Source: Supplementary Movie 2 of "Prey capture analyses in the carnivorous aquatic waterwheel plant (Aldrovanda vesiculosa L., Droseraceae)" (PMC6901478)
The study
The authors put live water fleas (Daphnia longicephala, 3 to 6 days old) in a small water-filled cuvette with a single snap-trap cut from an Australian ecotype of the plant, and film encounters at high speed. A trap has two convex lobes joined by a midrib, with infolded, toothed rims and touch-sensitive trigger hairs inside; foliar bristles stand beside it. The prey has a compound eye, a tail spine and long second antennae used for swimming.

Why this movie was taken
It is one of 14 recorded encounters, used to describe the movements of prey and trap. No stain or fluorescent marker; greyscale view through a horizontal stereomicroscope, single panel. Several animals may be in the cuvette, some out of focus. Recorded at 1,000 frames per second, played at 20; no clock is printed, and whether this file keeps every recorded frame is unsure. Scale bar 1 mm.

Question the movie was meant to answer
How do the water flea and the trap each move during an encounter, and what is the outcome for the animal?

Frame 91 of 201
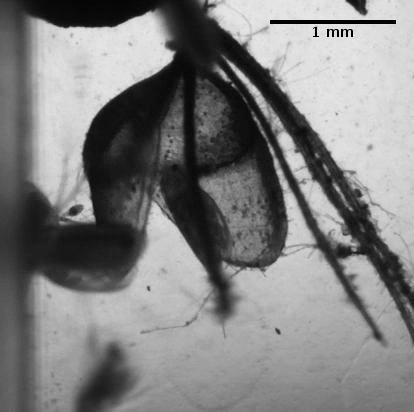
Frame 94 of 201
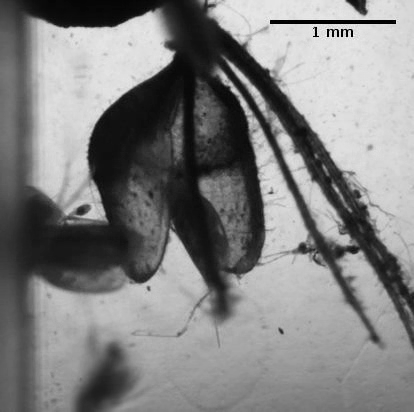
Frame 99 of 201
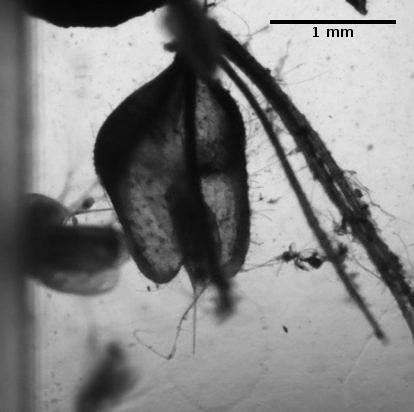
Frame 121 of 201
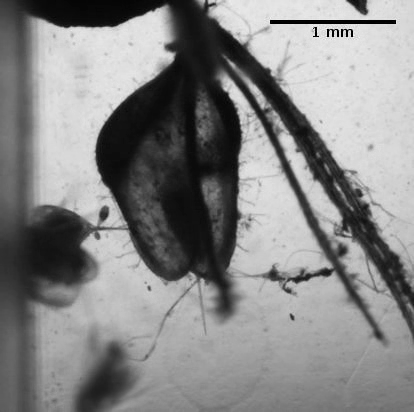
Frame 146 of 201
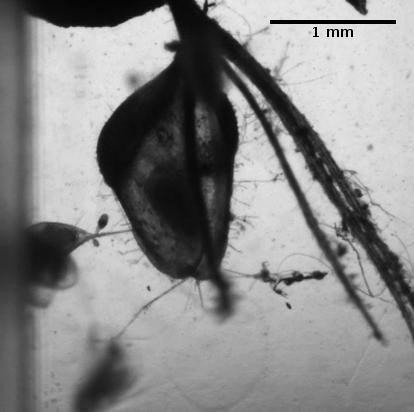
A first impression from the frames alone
Closure finishes in a second step when the prey's rear leaves the gap. Seen: the rims creep from about frame 110 to 121 with the flea's dark rear filling the tip gap. Between about frames 121 and 130 the near rim advances again by roughly 0.1 mm and the gap becomes a thin seam, just as the trunk shifts and the tail spine withdraws. Inference: the flea's body wedged the lobes apart while the midrib still carried closing torque, so the prey's own inward move released the rest of the closure. This corrects the summary's statement that the lobes only slowed steadily. It would mean that head-first struggling helps the trap to shut.

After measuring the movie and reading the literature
Trap tightens in bursts as trapped flea shifts
In one filmed capture, a waterwheel trap did not slow smoothly after its snap but narrowed in four short bursts, two of which came as the trapped water flea drew further in, though the film cannot tell whether the flea released the trap or the trap pushed the flea.

Tests that would settle the cause are missing: empty traps fired by a probe, rigid dummies and any force measurement. What follows is one event.

The trap's fast snap lasts about 14 frames, matching the paper's 14 ms. The first reader saw closure resume later as the flea's rear left the gap. That motion is real. The left lobe edge creeps at 0.05-0.16 px per frame in 112-118, moves at 0.44-0.70 in 118-130, and is almost still in 132-144; the right lobe also speeds up, in the opposite direction. Width near the tip falls from 0.701 to 0.593 mm. Distant objects do not jump. The reader's 0.1 mm is both sides together.

It is not a single second step but one of four bursts: 104-108, 119-130, 136-140 (right lobe) and 147-151. Clear inward flea displacement accompanies two of the four. At 136-140 the spine and rear are almost still; at 104-108 the spine retracts but the body edge is almost still. The first burst may be intrinsic: S3 and S11, the latter with its flea already outside, show a hump about 14 frames after peak speed, in S3 largely a sideways swing. A clear late burst appears in none of five other movies. S6, with a stuck rear, has a weak one in which the rim peaks slightly before the spine.

Order in the 119-130 burst: speed breaks at 117.1-117.4 (body), 118.2-118.3 (spine), 118.3 (right rim), 118.5-118.7 (left rim); half-rise 120.7, 121.8, 122.8 and 123.9. A smooth decay is excluded, and by these measures the near rim does not lead. But the right rim's 10% point precedes the spine's, it was already advancing in the direction the body drifted, and order at 147-151 is mixed. A lead of one to three frames, seen through a lobe, is weak evidence of cause.

The best account is that the animal propped the tip open and its shift let loaded lobes close; load and cause are inferred. A passive flea squeezed along fits nearly as well. The visible antenna sweeps only from about 121, after body and spine, so 'struggling helps the trap' is not established.

The source paper plots no lobe gap for PCA 2 (Figs. 2 and 4) but describes a similar sequence in PCA 7, which it reads as passive. What is added is a measured, burst-wise narrowing in one encounter: a new case of a described behaviour.

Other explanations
These overlap, so they need not sum to 1.
1. The lobes squeeze and turn a passive, tapered flea inward in jumps (about 0.45; compatible with propping, but the lobes drive). For: the right rim advances at 0.29 px/frame in 112-118 in the direction the body drifts; onsets nearly coincide; S6 rim peaks before spine; the paper explains PCA 7 so. Against: body half-rise leads the rims by 2-3 frames.
2. Active antenna stroke pushes the flea in (about 0.2). For: the outside antenna sweeps about 30 px in frames 121-127. Against: this starts 2-3 frames after body and spine, so it may be dragged or levered. Inside antennae cannot be seen.
3. Intrinsic multi-stage closure or recoil (about 0.25 for 119-130; likelier for 104-108 and possible for 136-140). For: +14-frame humps in S3 and S11, and bursts without clear flea motion. Against: no strong late hump in S11 or S3; S1 decays almost smoothly.
4. Rims slipping past the pinned antenna or spine rather than the trunk (about 0.15). Not excluded.
5. Dropped frames, camera shift or noise (<0.03). Against: checks.

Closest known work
Nearest opened: PMC6901478 (the source), PCA 7. Same: clamping, turning, then further closure. Different: 77 ms, described without lobe-speed traces, read as passive. What is left as new is only the measured burst-wise narrowing and its timing against the flea in PCA 2.
PMC4902084 (opened, passages): Venus flytrap has a fast snap, then slow damped closing; Aldrovanda is treated as one midrib-driven unit. No prey-controlled steps in the passages read.
PMC9330566 (opened, passages): robotic flytrap; cites Aldrovanda mechanics, no prey wedging in the passages read.
PMC5431978 (abstract only): Utricularia suction of daphniids, a different mechanism.
The paper defining Aldrovanda closure stages (Westermeier 2018, ref. 11 of the source) was not found in the searches, so intrinsic stages are unchecked there.

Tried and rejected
- Whole-frame difference: too coarse to separate lobe motion from prey or swing.
- Frame dropping: rejected from reference objects. Template tracks of the midrib top failed when a blurred object crossed, and the rim-corner track is weaker, so edge tracks carry the claim.
- The spine-tip tracker of a check failed before frame 106; the a check version was used for early frames.
- A late step in other traps: S1, S3, S6, S10, S11. The same local-motion measure does find the main-movie step, but the other traps are mostly seen face-on. S10 tracks after the snap were noisy (about 0.2-0.5 px).
- S7 (file MOESM8), the paper's own clamped-then-closed case, was the best positive control but could not be opened: the five-movie limit was used.
- 'Every burst follows flea movement' was dropped: clear in only 2 of 4.

